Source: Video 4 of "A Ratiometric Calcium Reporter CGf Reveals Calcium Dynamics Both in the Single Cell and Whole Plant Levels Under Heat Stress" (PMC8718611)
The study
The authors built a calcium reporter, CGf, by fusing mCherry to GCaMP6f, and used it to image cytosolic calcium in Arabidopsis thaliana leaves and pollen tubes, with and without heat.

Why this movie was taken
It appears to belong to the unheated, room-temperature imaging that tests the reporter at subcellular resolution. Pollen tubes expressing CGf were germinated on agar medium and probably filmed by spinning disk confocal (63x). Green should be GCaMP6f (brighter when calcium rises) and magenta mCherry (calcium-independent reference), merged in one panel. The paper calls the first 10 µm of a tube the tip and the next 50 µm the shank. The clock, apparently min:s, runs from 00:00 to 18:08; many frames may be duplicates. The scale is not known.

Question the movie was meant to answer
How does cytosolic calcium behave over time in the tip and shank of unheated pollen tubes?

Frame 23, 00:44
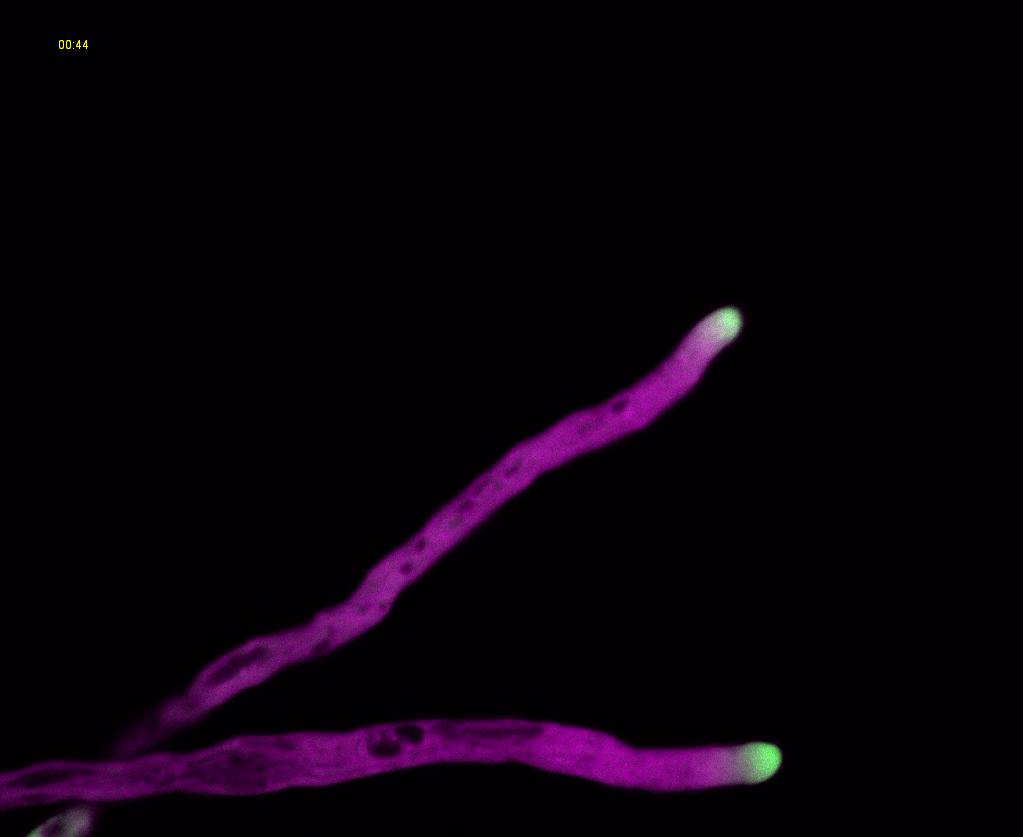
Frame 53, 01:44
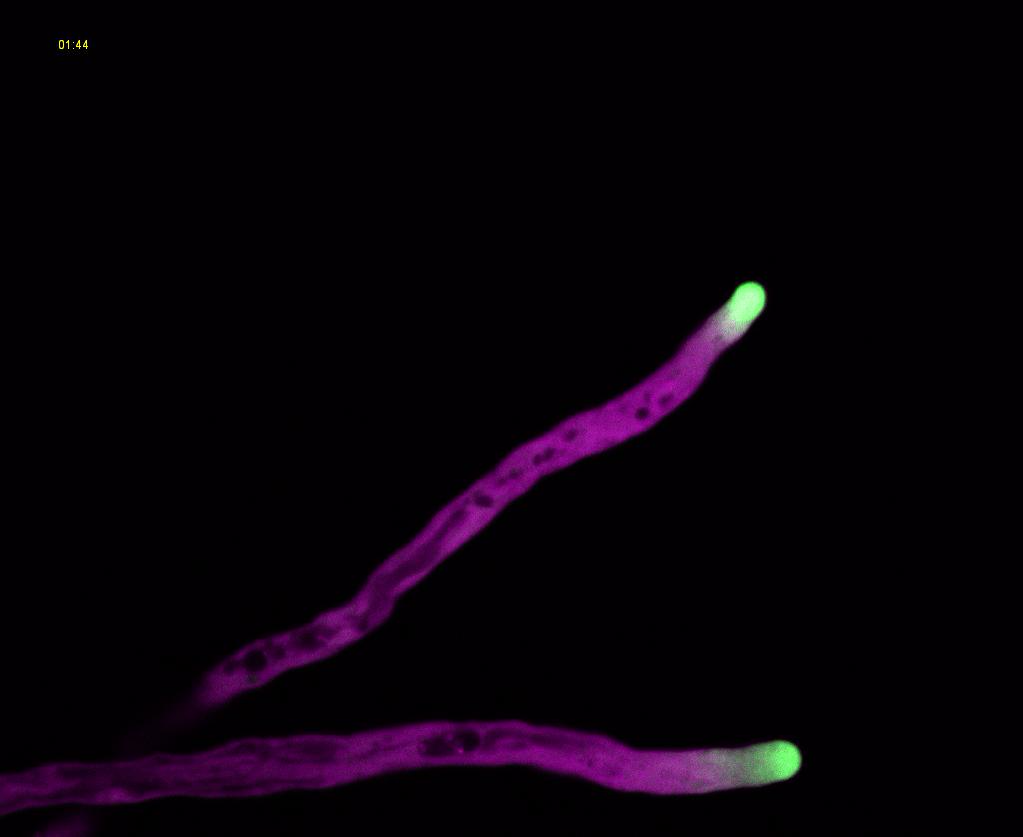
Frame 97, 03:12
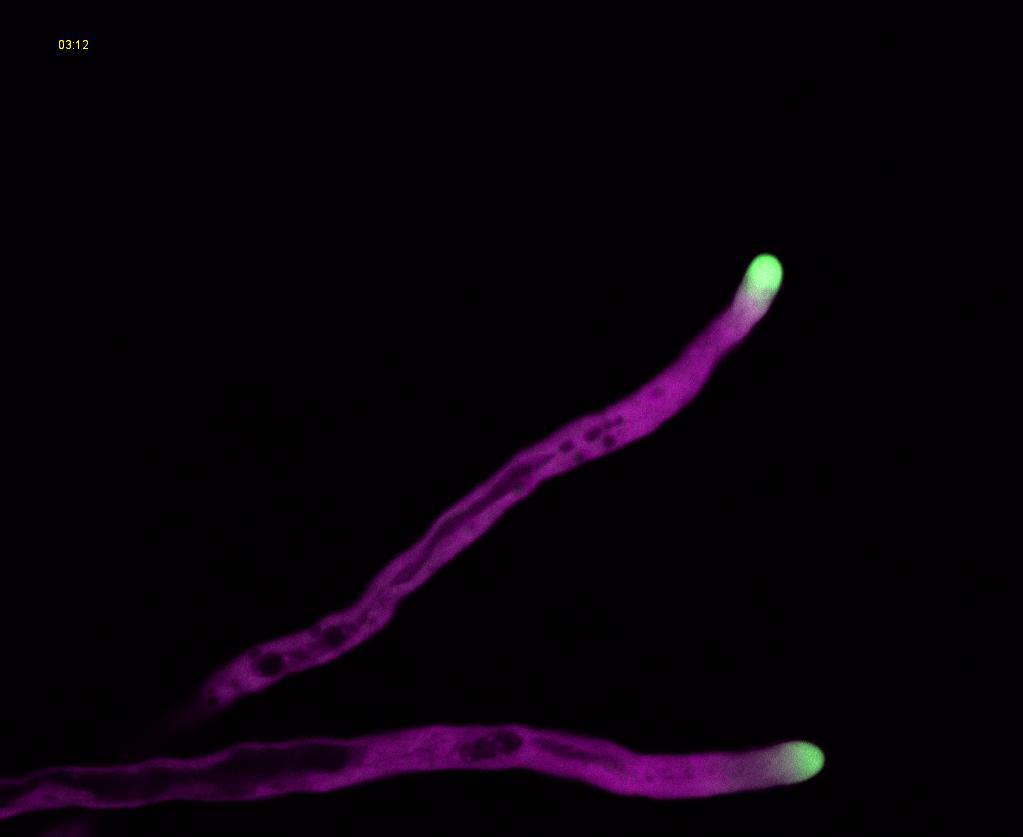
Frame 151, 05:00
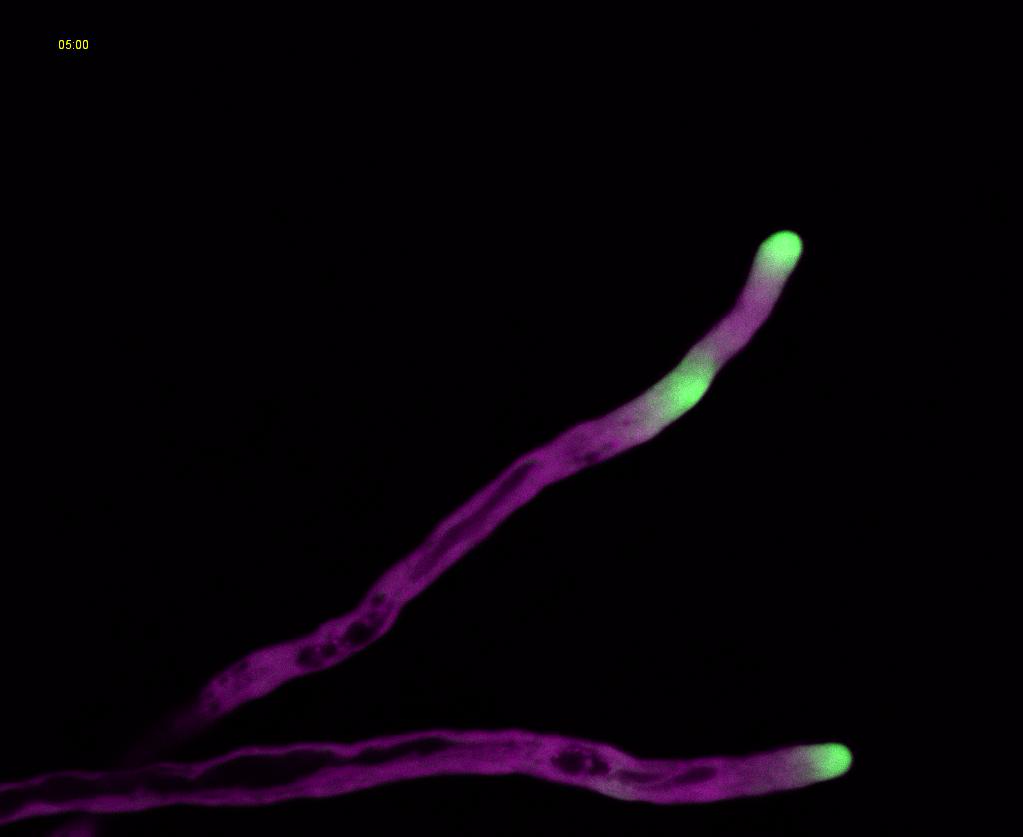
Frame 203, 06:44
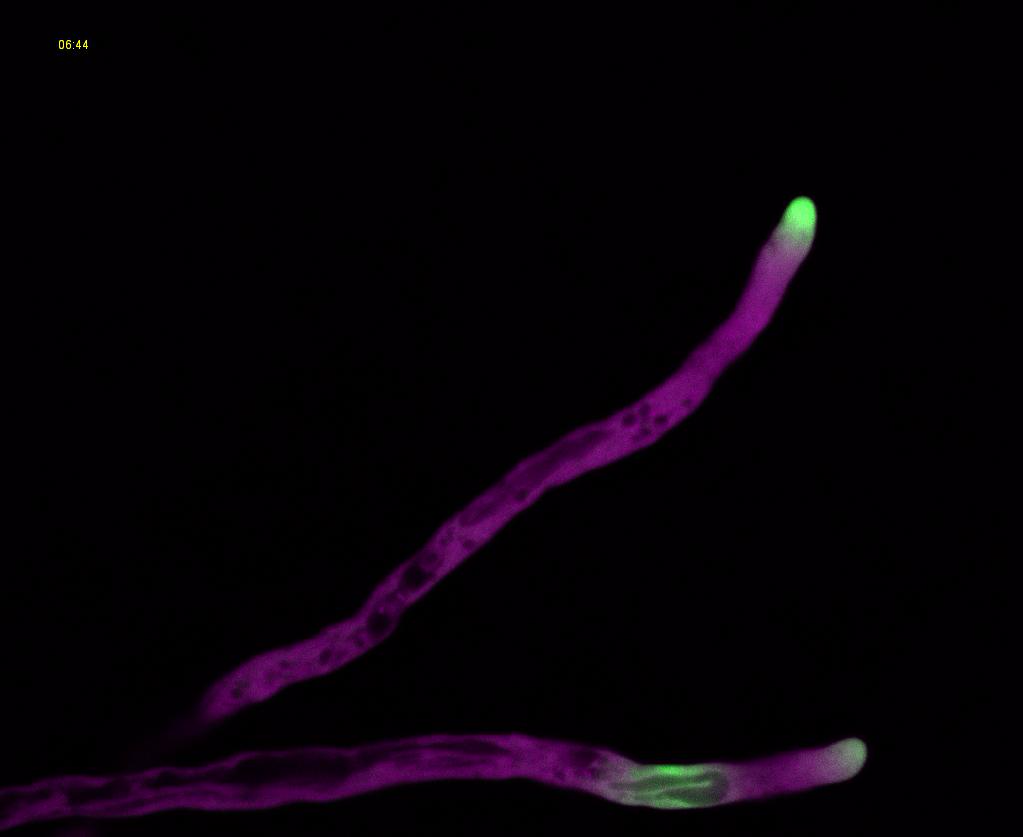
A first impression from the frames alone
A shank calcium site stays fixed while the apex grows away and fires at least four times. Seen: GCaMP6f switches on at full strength within one 2 s frame at about the same place in the tube at 02:26-03:08, 05:00-05:08, 05:36-05:40 and 06:12-06:20. Calcium between the site and the tip stays low, and the tip stays mostly high. The apex moves on, so the site belongs to the tube and is not a set distance from the tip. Inference: a persistent patch of plasma membrane, wall contact or anchored store acts as a hot spot. The usual picture of a growing tube is tip-focused influx over a quiet shank, so a stationary, repeatedly excitable shank site is not explained by the background.

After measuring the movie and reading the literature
One calcium spot that stays behind the tip
In one growing pollen tube, one place behind the tip switched calcium on in four separate episodes over about four minutes while the tip grew roughly eight micrometres further away, which may mark a lasting hot spot or a chance coincidence of scattered flickers.

First, what is missing. Blocking entry or store release, faster imaging and more unheated tubes would be needed to name a cause, and cannot be done here. The broadest test also failed: across all 23 upper-tube episodes, clustering is no better than chance (p = 0.11-0.24).

What is seen is nevertheless clear. A pollen tube grows at its tip, where calcium is high. In the upper tube one place behind the tip lit up in four episodes, one of them double, between frames 74 and 190. After drift was removed with the tube outline, all peaks fell at 570-582 px along the tube, a spread of about 1.3 um by my scale estimate. The apex meanwhile advanced 78 px, so distance to the tip rose from 146 to 212 px. The place stays with the tube and does not follow the apex. Green rose 6-14 fold while red stayed at 0.99-1.02 and width was unchanged; most onsets took one 2 s frame; tip calcium was unrelated (r = -0.08). An optical spot is unlikely but not strictly excluded.

The first reader's wording needs two corrections. The first episode lapses at frames 89-90, and calcium between site and tip is lower, not silent.

Is it a persistent hot spot? I think so at about 0.65. All four multi-frame episodes in this period, and 4 of 8 in the whole movie, share the place (p = 0.0015-0.0115), but that class was chosen afterwards. Three brief events in the same period were elsewhere, and none of 11 later episodes used the site. Organelles stream through whether or not it fires, although two episodes end as one passes. Membrane patch, wall contact or anchored store is untested.

Elsewhere support is thin. Video 6 has two places that re-fire, but only within about 20 s. Video 5 has a train beside a bulge that drifts in the image and was not registered. The lower tube's repeats cannot be separated from tip distance. So minute-long persistence rests on one site in one tube.

The authors named these events flickers and cite this movie for their not necessarily repeating at one place. Fig. 5 plots the other tube in tip-measured bins; Fig. 6 shows heat kymographs. Flickers are thus known; this recurrent address was not found in what I read, though two cited flicker papers were unavailable. Immobile puff sites are known in animal cells (abstract only).

The deciding experiment is tube-registered kymographs of many unheated tubes at 5-10 Hz, asking whether long flickers revisit addresses more often than shuffled events, with each calcium source blocked in turn.

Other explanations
1. Scattered flickers coinciding by chance. For: all-event tests not significant (p 0.11-0.24), later silence, authors' view of dispersed flickers. Against: four consecutive long events within 12 px. About 0.25.
2. A set distance behind the apex. Against: for these four episodes it rises 146 to 212 px. For: across all 23 episodes the tip-distance shuffle is not rejected (p = 0.21). Excluded for this site only; under 0.03.
3. Optical spot fixed in the image. Disfavoured, not excluded: the tube drifts about 10 px sideways and the peak keeps its perpendicular offset within 1.4 px, but a spot wider than the tube would also peak inside it, and drift along the tube was only about 3 px. Abrupt green-only changes with dark background argue against. About 0.02.
4. Focus, thickness or movement: against, mCherry 0.99-1.02, width unchanged. Under 0.02.
5. Organelle or vacuole. Dark-organelle index is 0.76 in events and 0.74 in quiet frames; organelles occupy 13% of event and 25% of quiet frames (no significance test). Against: they stream through, and the vacuole front lies at different places at different episodes. For: by eye the index dips at the end of two of four episodes (151-155, 169-170), and the 264-270 event elsewhere lies at the vacuole front. An invisible organelle is not excluded. About 0.08.
6. Store release versus surface entry: untested; both fit the best explanation.

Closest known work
Nearest, opened: PMC8718611 (source). Same: this movie; shank flickers, tip-sized and independent of the tip. Differs: described as dispersed and not necessarily repeating. Left as new: one tube-fixed place in the upper tube used by four episodes while the apex moved away.
PMC5853864 (opened, keyword passages): Arabidopsis pollen-tube calcium kymographs, tip spiking on arrest; no fixed shank site in those passages.
PMC7529407 (opened, keyword passages): pollen tip and nuclear calcium, peroxide-induced spread down the shank; no fixed site in those passages.
PMC7617832 (opened, keyword passages): Aspergillus germlings in high external calcium have subapical foci and waves, with no discernible repetitive pattern; different organism and stimulus.
PMC8302619 (not opened, search abstract): animal cells fire puffs at a few immobile, actin-tethered IP3-receptor clusters; similar pattern only, no shared mechanism shown.
Keinath 2015 and Diao 2018, cited by the source for flickers, were not found in searches, so an earlier report there cannot be ruled out.

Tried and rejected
First midline took in part of the lower tube; replaced. First lower-tube kymograph lacked drift correction; redone. First dark-organelle map mis-normalised; redone. Detection thresholds were not varied.
Upper-tube all-event clustering: not significant under uniform, shuffled-distance or jitter nulls (p 0.11-0.24). Lower tube, 32 episodes: excess close pairs against uniform (p = 0.0004), but maximum in 15 px p = 0.083, and against shuffled tip distances p = 0.31 and 0.71, so its apparent re-firing near 614-638 px and 330-350 px cannot be separated from tip distance in a tube that grew little. Not used as support.
Withdrawn from my first draft: that Video 5 repeats the finding, and that a fixed optical spot is rejected outright.

